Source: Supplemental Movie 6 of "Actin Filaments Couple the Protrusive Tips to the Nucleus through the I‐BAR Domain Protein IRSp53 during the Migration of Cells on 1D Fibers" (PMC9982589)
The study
The authors knock out IRSp53, an I-BAR domain protein that links the plasma membrane to actin, in U251 human glioblastoma cells with CRISPR/Cas9. They compare knockout and wild-type cells on suspended, fibronectin-coated polystyrene fibres and on flat surfaces.

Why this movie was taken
It belongs to the single-cell migration experiments, which used fibres of about 500 nm diameter (the diameter is not printed on this movie). Phase time-lapse, no fluorescence. Top panel: wild type (WT). Bottom panel: IRSp53 KO, with two cells in view, the lower one carrying tracking marks. Fibres run horizontally. The small coloured marks are tracking overlays: red for the cell body, green for the nucleus, according to the printed key. Each panel also carries the authors' own descriptive wording, to be set aside. The clock runs from 0000 to 08:50, apparently hours:minutes; the methods give 5 min between migration frames. Scale bars 20 µm.

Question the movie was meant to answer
How do cells with and without IRSp53 move along a fibre, and how do the positions of nucleus and cell body relate over time?

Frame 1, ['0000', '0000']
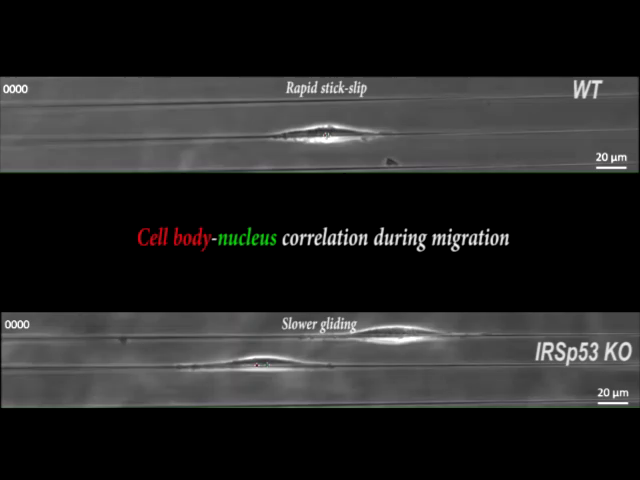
Each glioblastoma cell here is suspended on a fibre only about 500 nm wide, so it can adhere and pull along essentially one axis. Integrins grip the fibronectin coat, and in spindle cells on fibres the strongest adhesions typically gather at the two tips. Actin protrusion extends the front, while actomyosin contraction pulls against both ends; the cell advances when front grip outlasts rear grip. The nucleus, the largest and stiffest cargo, is moved by forces through the actin, microtubule and intermediate-filament networks. IRSp53 binds curved membrane through its I-BAR domain and recruits actin regulators through its SH3 domain, so its loss could weaken protrusion, adhesion or the coupling of nucleus to cell body. The experiment asks which kind of movement results.

At the start, all three cells are already polarised spindles, with a thick, phase-bright middle tapering onto the fibre, so knockout cells can still attach and elongate without IRSp53. The wild-type cell spans roughly 75 µm, and its nucleus and cell-body marks nearly coincide. The tracked knockout cell is longer, nearer 100 µm, with its marks several micrometres apart, the nucleus lying off-centre. One frame cannot say whether that offset is persistent, nor which way any cell will travel.

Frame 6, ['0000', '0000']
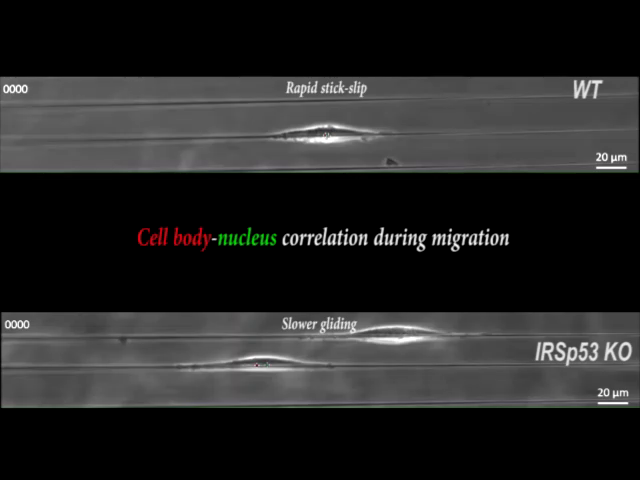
The cells have had no time to act: both clocks still read 0000, so this is the same instant held on screen. The wild-type and both knockout cells keep the same outlines, tip positions and nucleus-to-body spacing. This stillness therefore says nothing about how firmly the cells grip the fibre or whether they are pausing, and it does not make the knockout's nuclear offset a lasting one.

The biology to watch for once time advances is the order of events. If rear adhesions hold while the front extends, the cell should lengthen and then shorten abruptly when the rear lets go, with the nucleus probably shifting relative to the body centre. If adhesions turn over as fast as the front advances, length and nuclear offset should stay nearly constant while the whole cell translates.

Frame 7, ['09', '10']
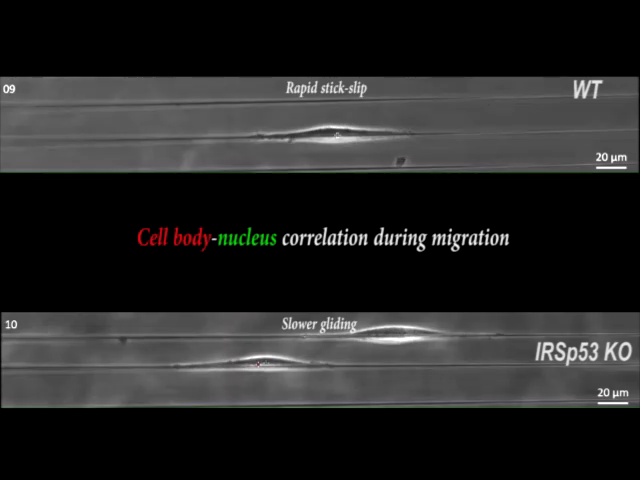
The wild-type cell is stretching along its fibre: both ends reach outward, its visible length rises from about 75 to about 110 µm, and its middle stays continuous but becomes slimmer. Actin-driven extension probably feeds both tips while their adhesions hold, loading the cell with tension. Alternatively, cytoplasm may be filling thin processes that were already there but too faint to see. This could be the stretching half of a stretch-and-release cycle, but no end has let go. The nucleus and body marks stay together, so the nucleus remains central as the two ends extend. Both shift by about 7 µm, but a particle on the neighbouring fibre shifts as much, so this is not secure evidence of migration.

The knockout cells barely change over this interval, which is probably about 10 minutes. The tracked one keeps its length, and its two marks stay 5 to 6 µm apart, within about 1 µm of where they were, so the nuclear offset simply persists.

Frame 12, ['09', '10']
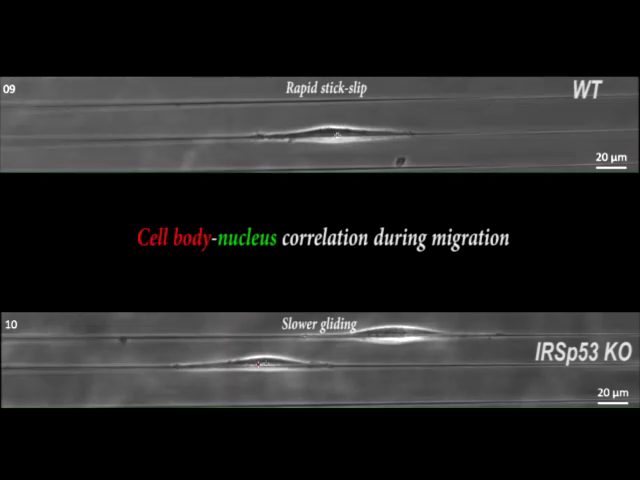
No biological time has passed: the clocks stay at 09 and 10, and all three cells keep the same outlines, tips and nucleus-to-body spacing. The wild-type cell's unreleased stretch therefore cannot be read as a sustained grip, and the knockout cells' stillness cannot be read as slow movement.

The held moment does allow one comparison. The stretched wild-type cell, at about 110 µm, is now about as long as the tracked knockout cell at just over 100 µm, so the length difference at the start was probably a passing state of the wild-type cell rather than a fixed effect of losing IRSp53. At similar length, the wild-type nucleus and body marks still nearly coincide while the knockout's remain a few micrometres apart, so elongation alone does not explain the offset. With one tracked cell of each type, weaker coupling of the nucleus to the cell body remains only a guess.

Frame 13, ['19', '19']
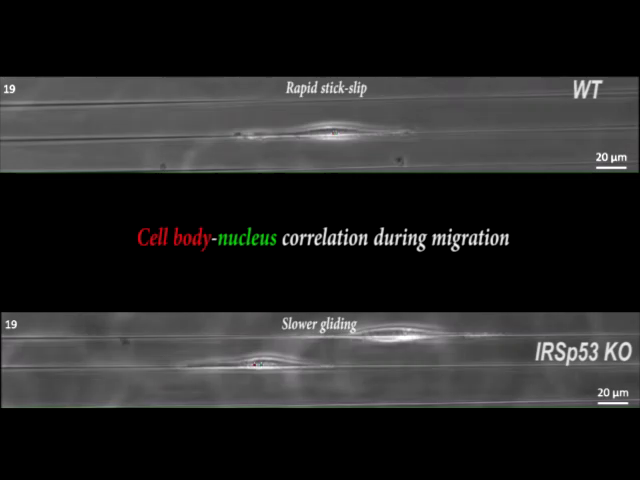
The wild-type cell goes on stretching, now from one end only. Its left process advances roughly 10 µm along the fibre while the opposite tip holds, bringing the cell to nearly 120 µm. Knots of material near the advancing tip lie farther out than before, which suggests that cytoplasm and membrane are entering the process, so this is probably real protrusion rather than a faint extension becoming visible. The thick middle looks more compact and the process behind the tip thinner, though a focus change exaggerates this. The nucleus and body marks stay within a few micrometres of each other and barely move, so the cell has extended its front without yet hauling its main mass forward. Tension is probably building against both adhesions, but neither end has released.

The tracked knockout cell shows no comparable extension. Its body and nucleus shift together by only a few micrometres, close to tracking error, and keep their offset. Its left end looks shorter, but defocus makes retraction uncertain.

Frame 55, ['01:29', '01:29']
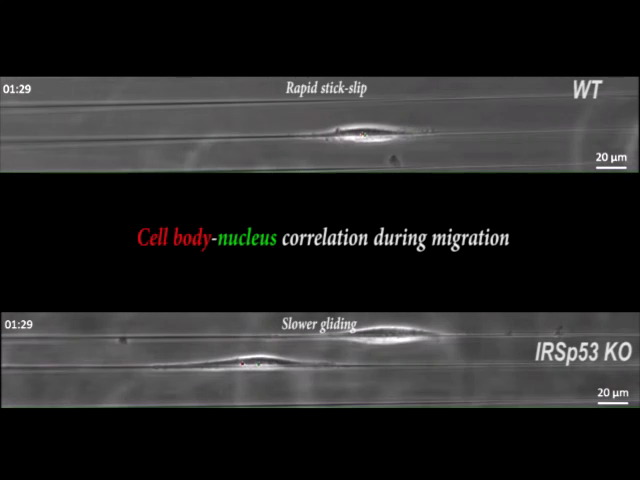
The wild-type cell completes a stretch-and-release in which both ends give way in turn. First both processes lengthen, taking it to roughly 155 µm by about 50 min. By 59 min the right process has withdrawn about 30 µm and the body creeps left, so right-hand adhesions probably slipped first, though defocus blurs that tip. The left process then loses about 15 µm by 01:09 and about 50 µm more by 01:20. The cell shortens to roughly 80 to 90 µm, and its body moves more than 30 µm right by 01:29, while the right process regrows. Left-hand adhesions probably failed under actomyosin tension; active retraction is an alternative. The process that led at first thus became the rear. The nucleus and body marks travel together, suggesting tight mechanical coupling.

The tracked knockout cell makes no such jump. Its left process extends about 15 to 20 µm, and the body mark follows by about 7 µm while the nucleus stays nearly put, so their separation reaches about 11 µm. The marks were only about 4 µm apart at 01:09, so the offset fluctuates and may largely reflect asymmetric elongation.

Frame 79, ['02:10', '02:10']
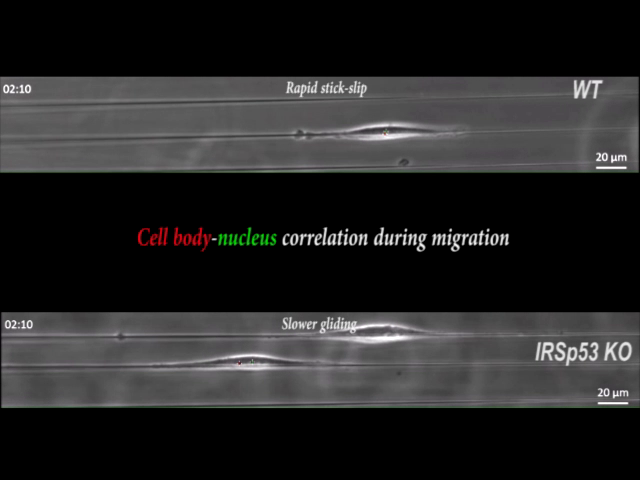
The wild-type cell loses its new front process, then restretches from both ends. By 01:39 its right process, on the side it jumped toward, has withdrawn roughly 20 µm, while the body mark moves back only about 3 µm. The particle on the neighbouring fibre shifts and turns at the same moment, so any larger recoil of the body cannot be judged. The right end was therefore not permanently anchored; its weakly attached process probably failed or was retracted, though faintness may exaggerate the loss. That process then regrows as a knotted extension, and between 01:49 and 01:59 the body moves about 16 µm after it, consistent with new adhesions there pulling it forward. By 02:10 the opposite process also reaches outward, ending in a knob, and the cell spans about 120 µm, probably loaded again. The nucleus and body marks stay nearly together through these changes.

The tracked knockout cell remains long and almost stationary, its tips holding. The gap between its nucleus and body marks falls from 11 to about 6 µm at 01:50, then widens to about 9 µm by 02:10, further sign that the offset fluctuates.

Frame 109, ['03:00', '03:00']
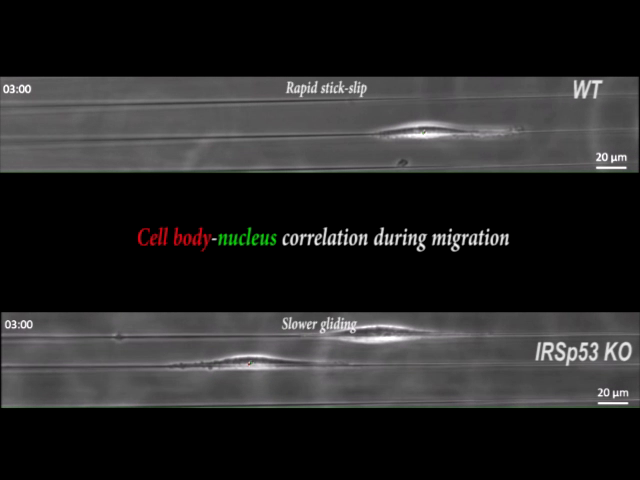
The wild-type cell completes another stretch-and-release, this time with its front holding. Both ends keep extending until about 02:29 to 02:39, when the cell spans roughly 155 µm. The left process then withdraws about 35 µm by 02:50, gathering into a knob while the body barely moves; by 03:00 it has shortened by about 30 µm more and the body has jumped about 15 µm rightward, with the neighbouring particle still. The right process meanwhile keeps its gains. Rear adhesions probably failed under actomyosin tension, with slack in the thin process absorbed before contraction hauled the body forward, though active retraction could contribute. The nucleus and body marks stay within a few micrometres, so the nucleus travels with this jump too.

The tracked knockout cell shifts gradually: its left end recedes about 10 µm, leaving a knotted tail, while its right process reaches farther. Its body mark moves about 6 to 7 µm onto a nearly stationary nucleus, closing the gap. That strengthens the view that its offset reflects unequal processes rather than permanent nuclear uncoupling.

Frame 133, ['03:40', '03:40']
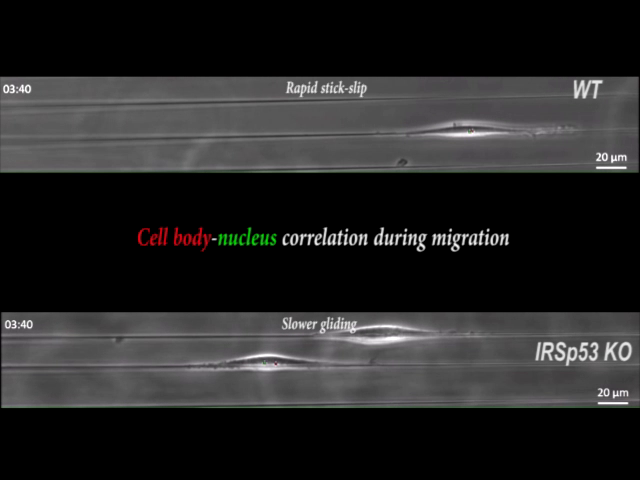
The wild-type cell now migrates almost continuously. Its body advances about 30 µm in 40 minutes, roughly 5 to 10 µm per 10 minutes, without recoil, while the neighbouring particle stays put. The knotted front process moves ahead of it by a similar distance, slipping back only slightly around 03:20, and the rear follows, leaving a thin, knobbed tail. New front adhesions probably form as rear ones give way in small steps, so little tension accumulates for a sudden release. Wild-type migration thus includes smooth phases between stick-slip jumps. The nucleus and body marks remain within a few micrometres of each other.

The tracked knockout cell also translates, more slowly: its tail recedes and its leading process reaches farther, both by roughly 10 to 15 µm. By 03:40 a short strand angles off the fibre at its leading tip, probably a lateral protrusion, so such a structure can form without IRSp53. Its body mark advances about 18 µm but its nucleus only about 9, reopening a gap of 7 to 8 µm. The nucleus now trails the body mark, consistent with looser coupling, but unequal processes could still explain it. The other knockout cell hardly moves.

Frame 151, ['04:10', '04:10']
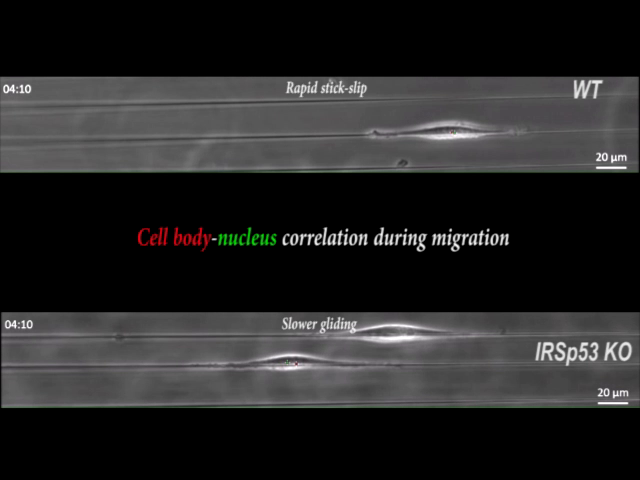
The wild-type cell's smooth advance ends in another slip, this time at the leading end. It moves about 7 µm forward by 03:50; by 04:00 its front process has withdrawn nearly 50 µm into a thickened body while the rear holds with a swollen knob. Front adhesions probably failed under actomyosin tension, though active retraction is possible. Rounded bulges on the shortened cell look like blebs, likely excess membrane pushed out under contractile pressure; they fade by 04:10 as both ends re-extend.

The body has by then recoiled about 20 µm from its furthest point. The nucleus lags at first, opening a gap of about 5 µm, then closes to under 3, so wild-type coupling is tight but not rigid during fast release.

The tracked knockout cell glides on without recoil, body and nucleus advancing about 13 to 15 µm. The oblique strand at its leading tip, nearly 10 µm long at 03:50, fades by 04:00 and is gone by 04:10. The gap fluctuates between about 4 and 9 µm, with the nucleus always trailing, which weakens the idea of progressive uncoupling. The other knockout cell advances too, by roughly 5 to 8 µm.

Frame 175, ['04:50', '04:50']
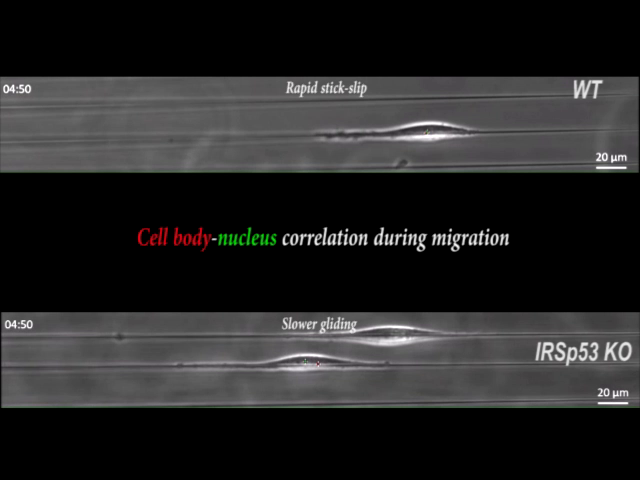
The wild-type cell runs a fourth stretch-and-release cycle and is carried further back the way it came. Both processes extend together, taking it from about 105 to roughly 160 µm by 04:39 while the body moves only a few micrometres, so both sets of adhesions probably hold as tension builds. By 04:50 the right process has withdrawn by 55 to 60 µm and the body has jumped about 12 µm left, while the left tip keeps its ground. The right-hand adhesions probably failed for the second time running, making that former front the rear, though active retraction is possible. The nucleus stays within about 3 µm of the body mark throughout.

The tracked knockout cell glides on: its body advances about 14 µm and its nucleus about 12, still trailing by roughly 8 µm. Late on, its leading tip recedes about 9 µm, yet the body does not recoil. The other knockout cell's leading process also shortens, by roughly 15 µm, with little body movement. Knockout processes can therefore withdraw too, perhaps under less stored tension.

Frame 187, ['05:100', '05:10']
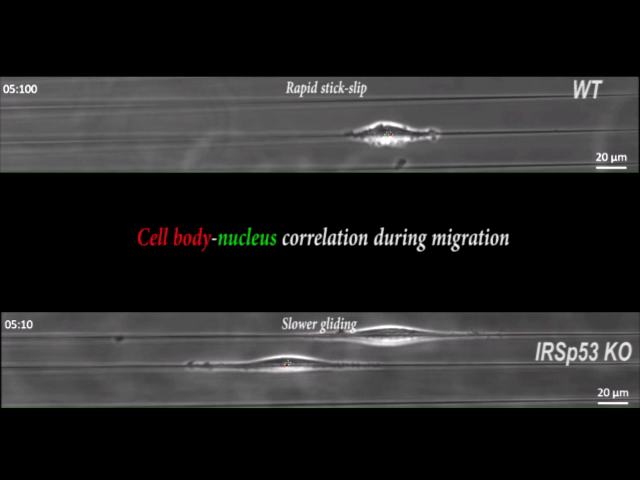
The wild-type cell completes its fourth release, then slips the other way. By 05:00 its right end has withdrawn about 40 µm and the body has moved nearly as far left, while the left tip almost holds, probably as contraction hauls the body toward surviving adhesions. By 05:10 that left tip gives way by about 16 µm and the body moves about 13 µm back as the right process re-extends, ending in a knob. Rounded bulges reappear on the shortened cell, about 60 µm long, again probably blebs. The nucleus trails the body mark by only 2 to 3 µm in each direction, supporting tight but slightly compliant coupling.

The tracked knockout cell reverses, revising my picture of recoil-free gliding: after its right tip shortened, the nucleus slides back about 12 µm and the body mark about 20 µm, closing their gap almost completely. Its nucleus therefore isn't permanently displaced, and its length changes far less than the wild-type cell's. The other knockout cell re-extends its right process with little body movement.

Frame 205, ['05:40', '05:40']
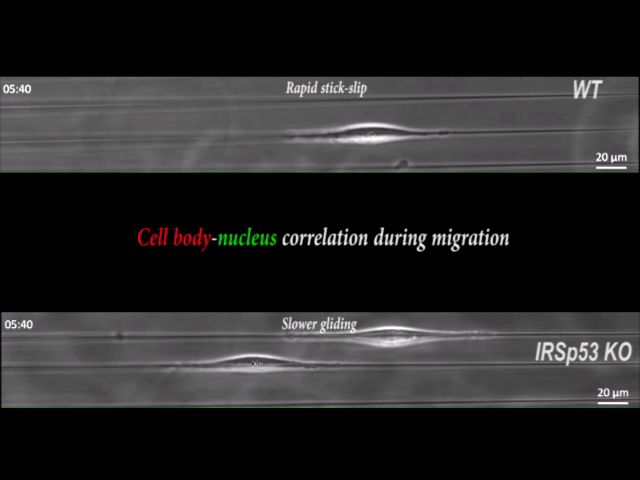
The wild-type cell respreads from its shortened state, then shifts left. By 05:20 both tips reach outward, taking it from about 60 to 90 µm, while the body moves about 6 µm right. The right end then withdraws roughly 12 µm as the left keeps advancing, and the body reverses by nearly 20 µm by 05:40. Right-hand adhesions probably gave way before much tension had built, making this a small slip. The right process then re-extends, giving a length near 110 µm. The blebs fade as the cell spreads, consistent with their membrane being drawn back into the surface. The nucleus stays within a few micrometres of the body mark.

The tracked knockout cell continues its reversal, travelling about 20 µm as its left process advances and its right tail shortens by roughly 25 µm, mostly by 05:20. At 05:30 a short projection rises off the fibre at the new leading tip. The body mark leads the nucleus by about 6 µm, then the nucleus closes to about 3. The nucleus thus follows late but is not disconnected. Over this interval the knockout covers more net distance than the wild type, with less length change. The other knockout body stays put.

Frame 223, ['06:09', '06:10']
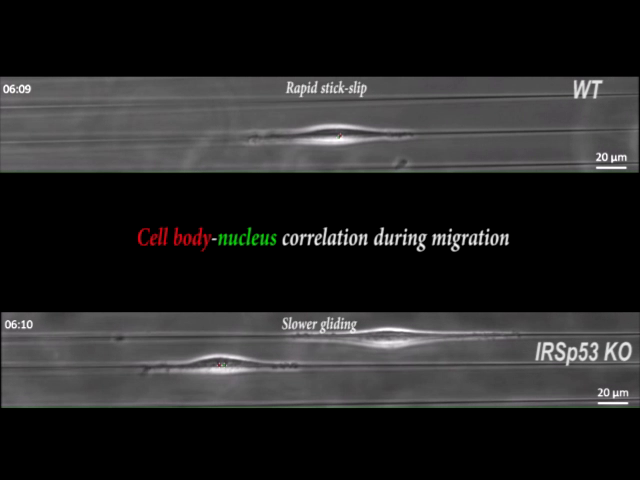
The wild-type cell moves left with its body advancing steadily, even though its ends still stretch and release. By 05:50 both tips extend by roughly 11 µm, bringing it to about 130 µm. The right, rear end then withdraws nearly 40 µm in two steps, while the left end first holds and later extends about 12 µm. The body advances only 4 to 10 µm per 10 minutes, about 20 µm in all, without recoil. Rear adhesions probably yielded gradually as the front gripped, so length returns to about 110 µm without a jump. The nucleus stays within about 3 µm of the body mark.

The tracked knockout cell travels a similar 20 to 23 µm the same way, its tail shortening faster than its front advances. Its leading tip carries short projections off the fibre, on one side at 05:50 and the other by 06:10, so probably brief lateral protrusions. The body leads first, opening a gap near 7 µm, then the nucleus catches up to about 3 µm, again consistent with delayed rather than lost coupling. Wild-type and knockout speeds thus overlap during smooth phases; what has set wild type apart is its abrupt releases. The other knockout cell lengthens its right process by roughly 15 µm, but its body barely moves.

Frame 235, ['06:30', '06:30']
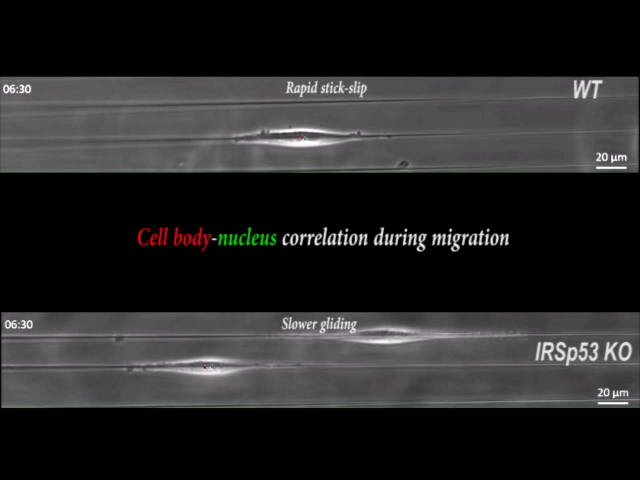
The wild-type cell moves left by two different routes. By 06:20 the front advances about 15 µm and the rear withdraws about 18, so the cell stays near 110 µm long while its body travels roughly 16 µm, with the neighbouring particle still. Attachment and release are probably balanced, making this fast movement without net stretching. By 06:30 the body gains about 10 µm more while the front tip draws back 7 to 10 µm. Front adhesions probably slipped, or that tip was retracted, while slackening rear grip still let contraction pull the body forward; the focus shift makes the tip's retreat less certain. A thin strand remains behind the thicker rear. The nucleus trails the body mark by only 2 to 3 µm.

The tracked knockout cell extends its front about 10 µm while its rear nearly holds, lengthening modestly. At 06:20 projections stand off the fibre on both sides of its front process, up to about 10 µm long; by 06:30 they are gone. Its body and nucleus advance about 10 and 8 µm, reopening a gap near 5 µm, so the nucleus nearly keeps pace. It covers less than half the wild-type distance here. The other knockout body barely moves.

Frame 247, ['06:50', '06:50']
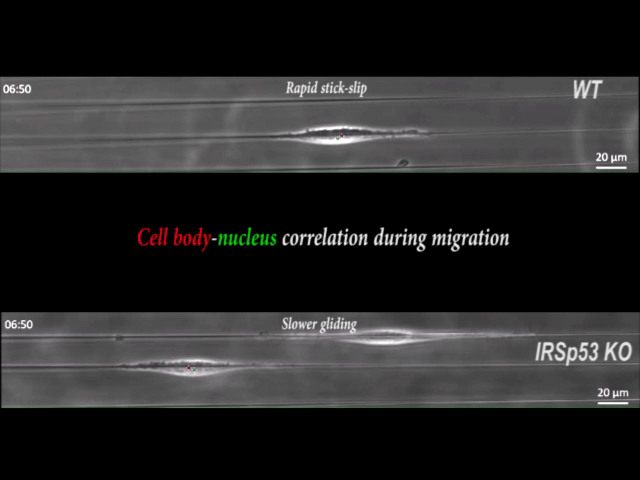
The wild-type cell loses its left-hand front and reverses, its body travelling about 25 µm right while the neighbouring particle stays still. By 06:39 the left end has withdrawn about 23 µm, the body has moved about 13 µm and the right tip has advanced, so the cell shortens only slightly. This supports my tentative reading that the left tip was already slipping at 06:30. Those adhesions probably failed while the right-hand ones held, though active retraction is possible. Small bumps crowd the withdrawn side, probably surplus membrane, and mostly smooth out as the right process extends further and pulls the body another 11 µm. The nucleus swaps sides of the body mark, now trailing rightward by 2 to 3 µm: a short lag that follows direction.

The tracked knockout cell keeps gliding left, body and nucleus advancing about 10 to 12 µm as their gap narrows to roughly 4 µm. Knobs on its front process at 06:40 disappear by 06:50 without recoil. The other knockout cell extends both ends slightly, its body stationary.

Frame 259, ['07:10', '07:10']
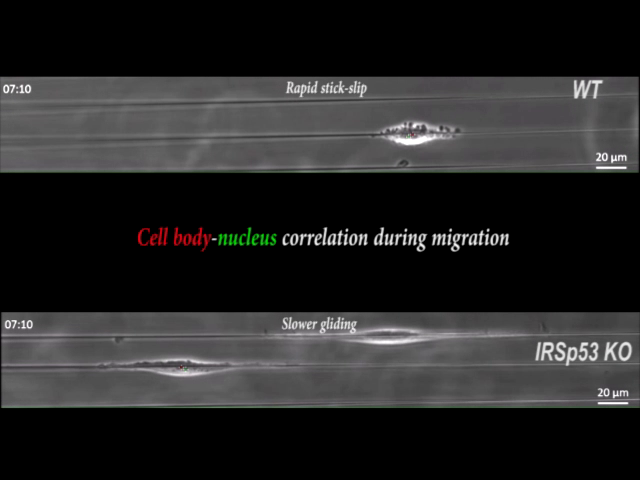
The wild-type cell completes its reversal with the most complete rear release so far. By 07:00 its left end has withdrawn nearly 60 µm, its body has jumped about 36 µm right past the still neighbouring particle, and its right tip has gained about 10 µm. The cell shortens from about 100 to 50 µm. Left-hand adhesions probably failed while the right-hand front held, letting actomyosin contraction haul the body forward, although active retraction could contribute. Dark rounded bulges crowd the shortened surface, probably blebs and folded surplus membrane. They persist at 07:10 as the whole cell moves another 10 µm right and respreads only slightly, consistent with membrane not yet taken up. The nucleus trails the body mark by only 1 to 3 µm, even through this jump.

The tracked knockout cell extends its left front about 15 µm, while its body and nucleus advance only about 5 µm. The body leads first, widening the gap to about 6 µm, then the nucleus catches up. The knockout cell therefore stretches too, without a release here. The other knockout body stays put.

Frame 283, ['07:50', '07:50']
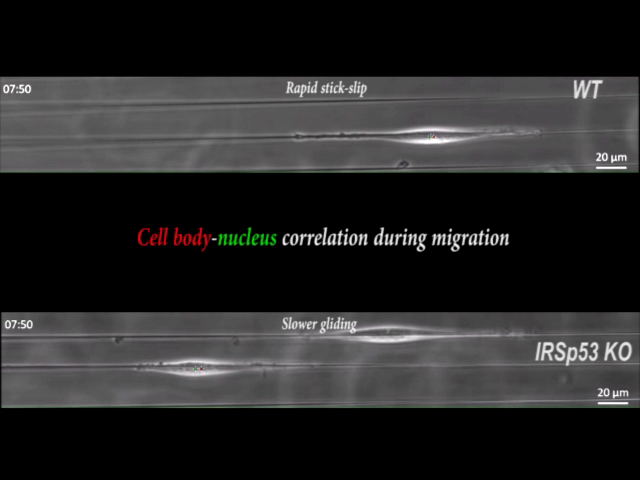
The wild-type cell respreads into the stretching half of another cycle. Its bulges mostly vanish by 07:19 as both processes shoot out, supporting my reading that they were surplus membrane, which probably helped supply the extension. Length rises from about 58 to 160 µm, with gains shrinking from about 40 to 10 µm per 10 minutes, perhaps as spare membrane runs out or tension rises. The body creeps about 13 µm right, roughly 2 to 5 µm per 10 minutes, against a still particle, so both ends probably hold. The nucleus trails it by only about 2 µm.

The tracked knockout cell reverses again. Its left front withdraws roughly 20 to 25 µm overall, partly re-extending on the way, while its body mark shifts about 12 µm right. The nucleus moves only about half as far, its gap swapping sides and reaching about 8 µm before closing to about 3. This again fits delayed nuclear following, though lopsided shape change contributes. The other knockout body stays put.

